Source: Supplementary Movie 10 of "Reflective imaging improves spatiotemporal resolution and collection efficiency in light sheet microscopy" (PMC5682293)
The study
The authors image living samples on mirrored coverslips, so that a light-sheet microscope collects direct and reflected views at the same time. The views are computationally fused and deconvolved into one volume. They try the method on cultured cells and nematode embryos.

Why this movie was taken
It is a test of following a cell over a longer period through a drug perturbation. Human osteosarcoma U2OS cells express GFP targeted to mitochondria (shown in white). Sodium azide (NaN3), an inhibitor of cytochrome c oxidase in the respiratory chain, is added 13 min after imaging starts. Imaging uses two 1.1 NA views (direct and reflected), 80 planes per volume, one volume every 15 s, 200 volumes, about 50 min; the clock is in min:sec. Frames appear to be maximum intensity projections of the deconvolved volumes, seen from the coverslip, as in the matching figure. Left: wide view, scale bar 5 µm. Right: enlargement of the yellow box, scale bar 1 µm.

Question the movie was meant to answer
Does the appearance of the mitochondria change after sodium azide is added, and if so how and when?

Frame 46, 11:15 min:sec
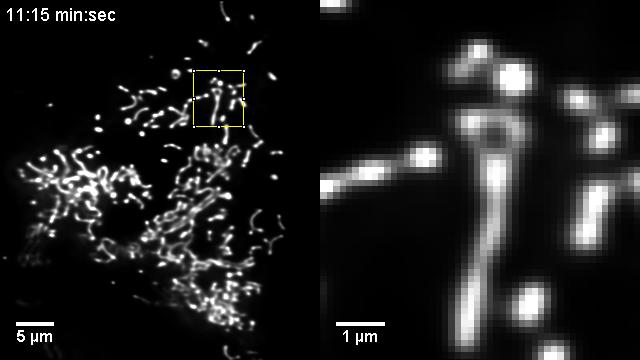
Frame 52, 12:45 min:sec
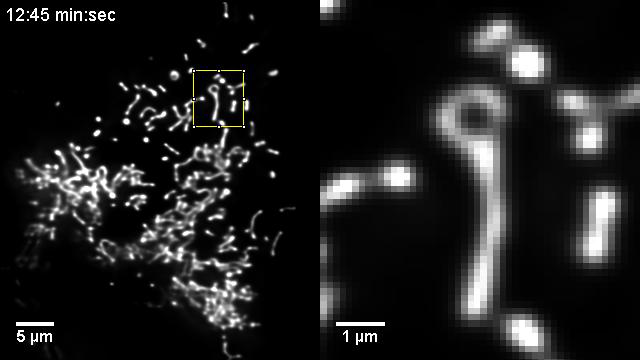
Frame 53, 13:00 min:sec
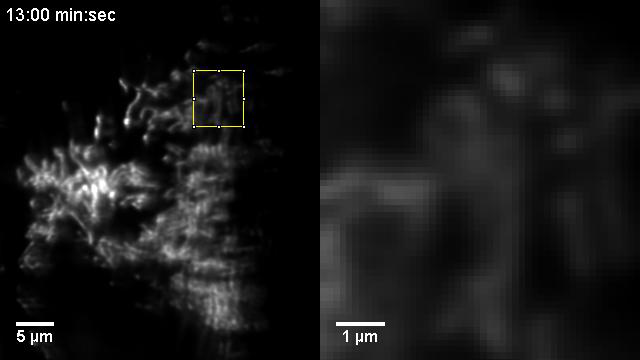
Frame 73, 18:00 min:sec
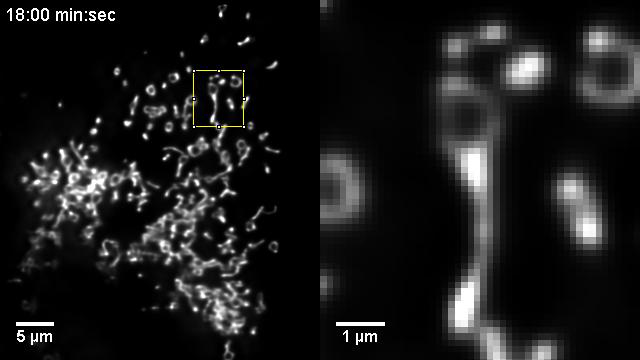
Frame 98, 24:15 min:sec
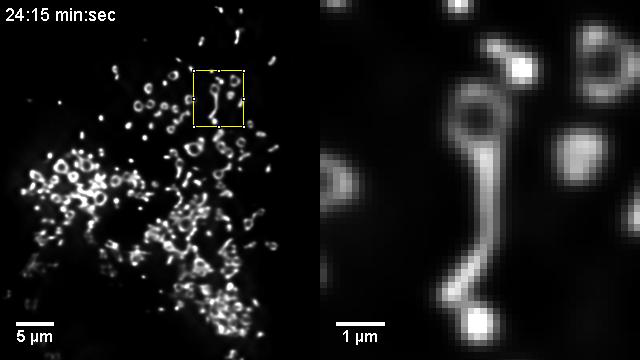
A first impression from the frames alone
Two-phase response: a fast, reversible dumbbell-like thinning, then slow conversion to a ring. Seen: by 14:00 the previously fairly even tubule has two bright ends joined by a thin, dim bridge. The form is still clear at 19:45, then the shaft evens out by about 24:00 without dividing. Established: soluble matrix protein normally diffuses along an open tubule of a few micrometres in seconds, and reversible pearling of mitochondria is known from other stresses. Inference: unevenness lasting minutes is hard to explain by slow GFP mixing in an open lumen. It more likely reports local thickness or a constriction. A fast tension, osmotic or ionic response may therefore sit on top of the slower respiratory response, and drug addition itself could cause the first phase. This revises the notes' 'matrix GFP redistributes' reading.

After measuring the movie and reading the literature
One mitochondrion's dumbbell shape was there before azide
In one tracked mitochondrial tubule a dumbbell with a dim waist deepened around the time azide was added and faded within about eight to ten minutes, but the same tubule had shown a milder dumbbell minutes before the drug and dumbbells did not become more common in the rest of the cell.

Missing tests first. The claim of a fast response to drug addition needs a vehicle and osmolarity control, other tubules behaving alike, and volumes or FRAP for diameter and continuity. Only the second could be tried, as a count, and it came out against the claim: outside the boxed tubule, segments with a waist below half of both ends were 203 of 1890 before the drug, and 21 of 264 and 19 of 226 in frames 63-70 and 71-78. These are repeated counts in one cell, and single tubules could not be followed through the blur.

What is seen concerns one tubule. Its waist-to-end brightness falls from 0.84 just before addition to about 0.36 in the first two minutes after imaging resumes, stays near 0.4 until 19:45 and returns to about 0.6 by 22-25 min. A second trace agrees, and blurring pre-drug frames does not reproduce it. So the dumbbell is real.

The baseline was misread. The tubule was even for only about the last three frames before azide. At 4:45-7:00 it already had a bright bulb under the loop, a bright tip and a dim shaft, ratio 0.48-0.59; neck-to-shaft at 4:15-5:45 (0.43-0.47) is close to post-drug values. It then rose to 0.84 with no drug. The later 'recovery' returns to this ordinary uneven state.

Against this reading: the drug-time low (0.30) is deeper than any whole-tubule value before, the step is the sharpest in the record, and small field shifts point the same way in frames 63-78 (CV 0.249 against 0.225; median of longest segments 0.54-0.55 against 0.58-0.59). Something extra may have happened.

'Thinning' is not shown: the waist is dimmer but its width stays near 0.4 um, the resolution limit. Onset also falls inside about four minutes of blur after the addition. Rings appear across the cell in the same minutes, so two separate phases are not established.

Fig. 5c shows this tubule at 12.5 and 17.5 min, the latter clearly a dumbbell, but the paper reports only fragmentation and circularization. Spontaneous reversible matrix constriction is known (PMC5472732), as is uptake of tubes into ring-like bodies after depolarization (PMC5762872). New is only the timing in one tubule.

Best reading, about 60%: a pre-existing, fluctuating uneven tubule, perhaps deepened by the addition. Cause and mechanism are untested.

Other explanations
1. Fast mechanical, osmotic or ionic response to adding fluid, on top of slow respiratory remodelling (the first reader's reading), about 15%. For: timing and depth of the step. Against: milder form predates the drug; 40 of 490 dumbbell segments in frames 63-78 against 203 of 1890 before. Needed tests that cannot be run: vehicle addition, osmolarity match.

2. First steps of the azide effect itself (bulbs forming and taking up the tube, as after CCCP), about 18%. For: rings form across the cell in the same minutes; PMC5762872 describes bulbs forming within tens of seconds while the tube shortens. Against: here the shaft evens out before the ring takes it up. If true there is one process, not two phases.

3. Pure focus or view-registration artefact, about 5%. For: sharpness loss on the same clock. Against: blurring pre-drug frames does not create it, and it persists at 17:15-19:45 when sharpness is largely back. It does make frames 53-65 unreliable for width.

4. Slow GFP mixing in an open lumen: unlikely on established diffusion times, about 2%, not tested (no FRAP). Tilt, or a neighbour overlapping the lower tip, cannot be excluded from projections.

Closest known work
Nearest: PMC5472732 (opened, passages): spontaneous, repetitive, reversible bead-on-a-string constriction of the matrix (CoMIC) in neurons, also seen in 293T, HeLa and HepG2. Same: reversible constriction and bulging of a matrix label without required division. Differs: calcium-driven, no azide in the passages read, not U2OS.

PMC5762872 (opened, passages): under CCCP bulbs form within tens of seconds and the tubular part shortens into an expanding ring-like spheroid within minutes without fission. Same: loop or bulb plus tail shortening into a ring. Differs: uncoupler, faster; no two-phase dumbbell in the passages read.

PMC13627768 (review, opened, passages): frequent reversible pearling under physiological conditions, with calcium, osmotic and tension links. Differs: our tubule has two ends and a waist, not periodic pearls, so its criteria are not strictly met. The primary paper it cites was not found by search.

Abstract only: PMC11853634 (phototoxic pearl-necklace mitochondria), PMC10998583 (thin tubules pulled by force).

Left as new: only the timing - one tubule whose dumbbell deepened at azide addition and faded before ring formation.

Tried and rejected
Blur as sole cause: rejected by blurring pre-drug frames. Cell-wide transient dumbbells: not found by two segment counts, with the boxed tubule's own wide-panel trace as positive control; individual other tubules were not tracked through the addition because frame 53 and the blur break identity, so a response in a few of them could be missed. Width thinning: FWHM does not fall, but it is at the resolution limit. Neck ratios in frames 1-16 not relied on. Other movies: unsuitable. Not possible: vehicle and osmolarity controls, FRAP, original volumes. Integrated-GFP conservation not attempted because of clipping and projection.

